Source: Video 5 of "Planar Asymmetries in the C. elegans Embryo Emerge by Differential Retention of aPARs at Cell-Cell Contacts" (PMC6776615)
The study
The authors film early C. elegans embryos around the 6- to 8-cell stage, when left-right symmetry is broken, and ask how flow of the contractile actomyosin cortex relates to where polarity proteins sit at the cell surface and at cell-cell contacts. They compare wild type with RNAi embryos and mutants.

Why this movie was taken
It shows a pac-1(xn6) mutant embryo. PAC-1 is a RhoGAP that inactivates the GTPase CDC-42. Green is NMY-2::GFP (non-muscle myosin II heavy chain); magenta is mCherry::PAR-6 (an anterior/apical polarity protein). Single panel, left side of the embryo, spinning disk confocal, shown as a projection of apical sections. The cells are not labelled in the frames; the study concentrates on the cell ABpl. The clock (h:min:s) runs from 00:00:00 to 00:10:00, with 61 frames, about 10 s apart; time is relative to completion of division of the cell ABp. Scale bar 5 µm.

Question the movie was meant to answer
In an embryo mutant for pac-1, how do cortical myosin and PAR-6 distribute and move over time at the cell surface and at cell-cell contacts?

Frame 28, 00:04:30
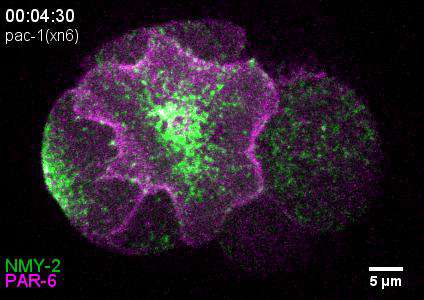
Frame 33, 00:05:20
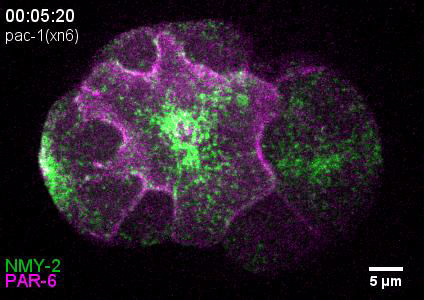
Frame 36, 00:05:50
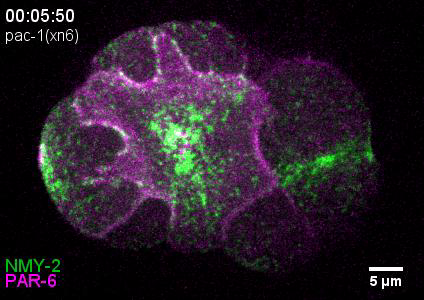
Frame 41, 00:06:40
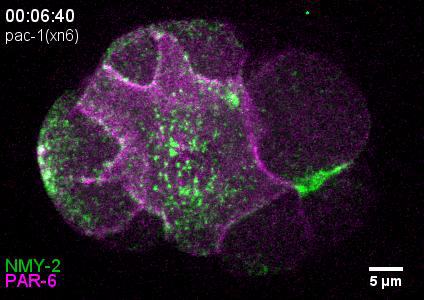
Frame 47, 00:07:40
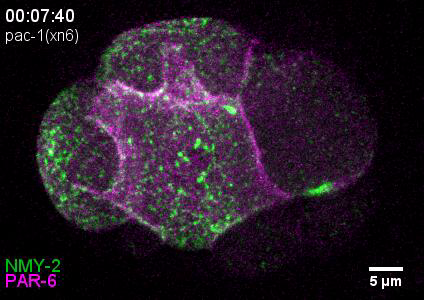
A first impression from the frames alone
ABpl appears to spread tapering PAR-6-rich arms across the middle of single neighbours, then withdraws them together. Seen: between about 4:00 and 7:00 ABpl's dorsal arm splits the dorsal neighbour into two rounded lobes, and an anterior-ventral arm splits ABal in the same way. By 8:30-9:20 each neighbour is one continuous rounded cell with no dividing boundary. The arms therefore did not lie in grooves between separate cells. The dorsal arm shrinks to a triangle and then into the contact, while the anterior arm fades over the same minutes. Inference: ABpl may extend thin, myosin-poor sheets over its neighbours' outer surfaces while its network contracts, and pull them in before rounding up. Retention of active CDC-42 at contacts could favour such sheets. Alternatively, each neighbour bulges on both sides of a contact seen partly face-on. The notes treat the dorsal arm alone and leave its nature open.

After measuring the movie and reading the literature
Cell arms spread over neighbours, then mostly retract
In this mutant worm embryo one cell (ABpl) for a few minutes appears to send flat or finger-like arms across the faces of single neighbouring cells; the dorsal arm then shrinks away, and similar arms occur in normal embryos and are already known.

The needed test, a z-section or a label on ABpl alone, cannot be run on these projected movies. Whether ABpl lies over its neighbours therefore stays an inference.

What is seen: ABpl's outline becomes star-shaped between 3 and 7 minutes, and two arms cross the middle of single neighbours. The dorsal neighbour looks like two lobes but by 8:30-9:00 is one smooth cell. ABal's lobes are joined along its anterior rim throughout.

The dorsal arm is at least 3.6 µm long at 4:00, about 7 µm at 7:40 and 1 µm by 9:40. It narrows from about 12 to 3 µm as the lobe bases move ventrally, so part of its shape comes from the neighbour advancing. PAR-6 in it is brighter than on ABpl's free surface, about 110 against 80, with a crisp outer and diffuse inner margin. I infer a thin ABpl layer over a flat contact carrying extra PAR-6; the late triangle may be only a face-on contact.

Joint withdrawal fails in this embryo (0 of 1). The anterior streak is sharpest near 7:00, slides about 5 µm ventrally and is still detectable, weaker, at 10:00. Nor are the arms free of myosin, which lines their edges.

The dorsal arm appears in 3 of 3 readable embryos, two of them wild type, with similar rough lengths at 6:40 (about 7.5 and 8 µm against 6.5). The anterior split appears in 2 of 3: wild-type Video 1 lacks it. A cleft in ABal also shows in one cdc-42 RNAi embryo. So the mutation is not needed for the dorsal arm. Against my reading that pac-1 changes mainly visibility, Fig. 4B at 300" shows a more lobed pac-1 outline than wild type. With one readable pac-1 movie, an effect on size is untested, as is any role for CDC-42.

The source draws the fingers and dorsal arm in Fig. 1A and shows them in Figs 1H, 3A, 4B and S3C. In the passages I read it analyses only the EMS- and P2-furrow arms. The nearest opened paper, PMC11637313, lists ABpl's dorsal lamellipodium, ventral protrusion and anterior filopodia in normal embryos; PMC7721714 reports humps lost before division.

Verdict: a well-seen, known behaviour, probably made more visible by PAR-6 left on contacts. What remains new is a detail in one embryo: the two arms end differently.

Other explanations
1. Neighbours bulge on both sides of a tilted contact seen face-on, without active ABpl protrusion: about 30% as main driver, not exclusive. For: arm narrows from 12 to 3 µm while lobe bases advance; late triangle looks like face-on contact. Against: thin streaks in ABal in wt PKC-3; published lamellipodium and filopodia.
2. Each lobe pair is two cells: under 3%. Against: lobes fuse without a boundary; ABal lobes are joined throughout.
3. Retained active CDC-42 in pac-1 is needed for the sheets: about 5%. Against: dorsal arm in 2 of 2 readable wt embryos; ABal cleft in cdc-42 RNAi myosin (1 embryo). That it enlarges the arms or adds an anterior one is untested, about 20%. For: the Fig. 4B outline and no ABal split in wt Video 1. Against: wt dorsal arm is not shorter, and wt PKC-3 has ABal streaks.
4. Grooves left by cytokinesis: about 5%. ABal and ABpr are not seen dividing here.
5. Imaging artefact (duplicate frames, bleaching, saturation): under 2%.

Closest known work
Nearest: PMC11637313 (opened, passages) states that in vivo ABpl has 'a dorsal lamellipodium, a ventral protrusion, and anterior filopodia', citing its ref. 21, and infers their orientation in wild type. Same arms. Left as new: only PAR-6 marking of them in pac-1 and the different endings of the two arms, in one embryo.
PMC7721714 (opened, passages): ABpl is among the two most irregular cells, with humps likened to lamellipodia and filopodia, smooth before division. Differs: wild-type membrane segmentation.
PMC8484649 (opened, passages): ABpl lamellipodium into the EMS groove, associating with MS; a different arm.
PMC6776615 (source, opened).
Pohl & Bao 2010 Dev Cell: not opened; the id tried (PMC2952354) was not in the open collection.

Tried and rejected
Two cells per lobe pair (rejected). CDC-42-dependent or pac-1-only arms (not supported). PAR-6 in cdc-42 RNAi (too dim; myosin used). PAR-3 in pac-1 as a second mutant embryo (not resolved). Wild-type arm length: only by-eye readings, since the wt contrast did not suit the pac-1 threshold. Left-lobe values before about 4:40 dropped because the box covered ABpl. ABal streak positions before about 5:50 are unreliable because the peak jumps. gsk-3 movie not opened (limit of five movies used).

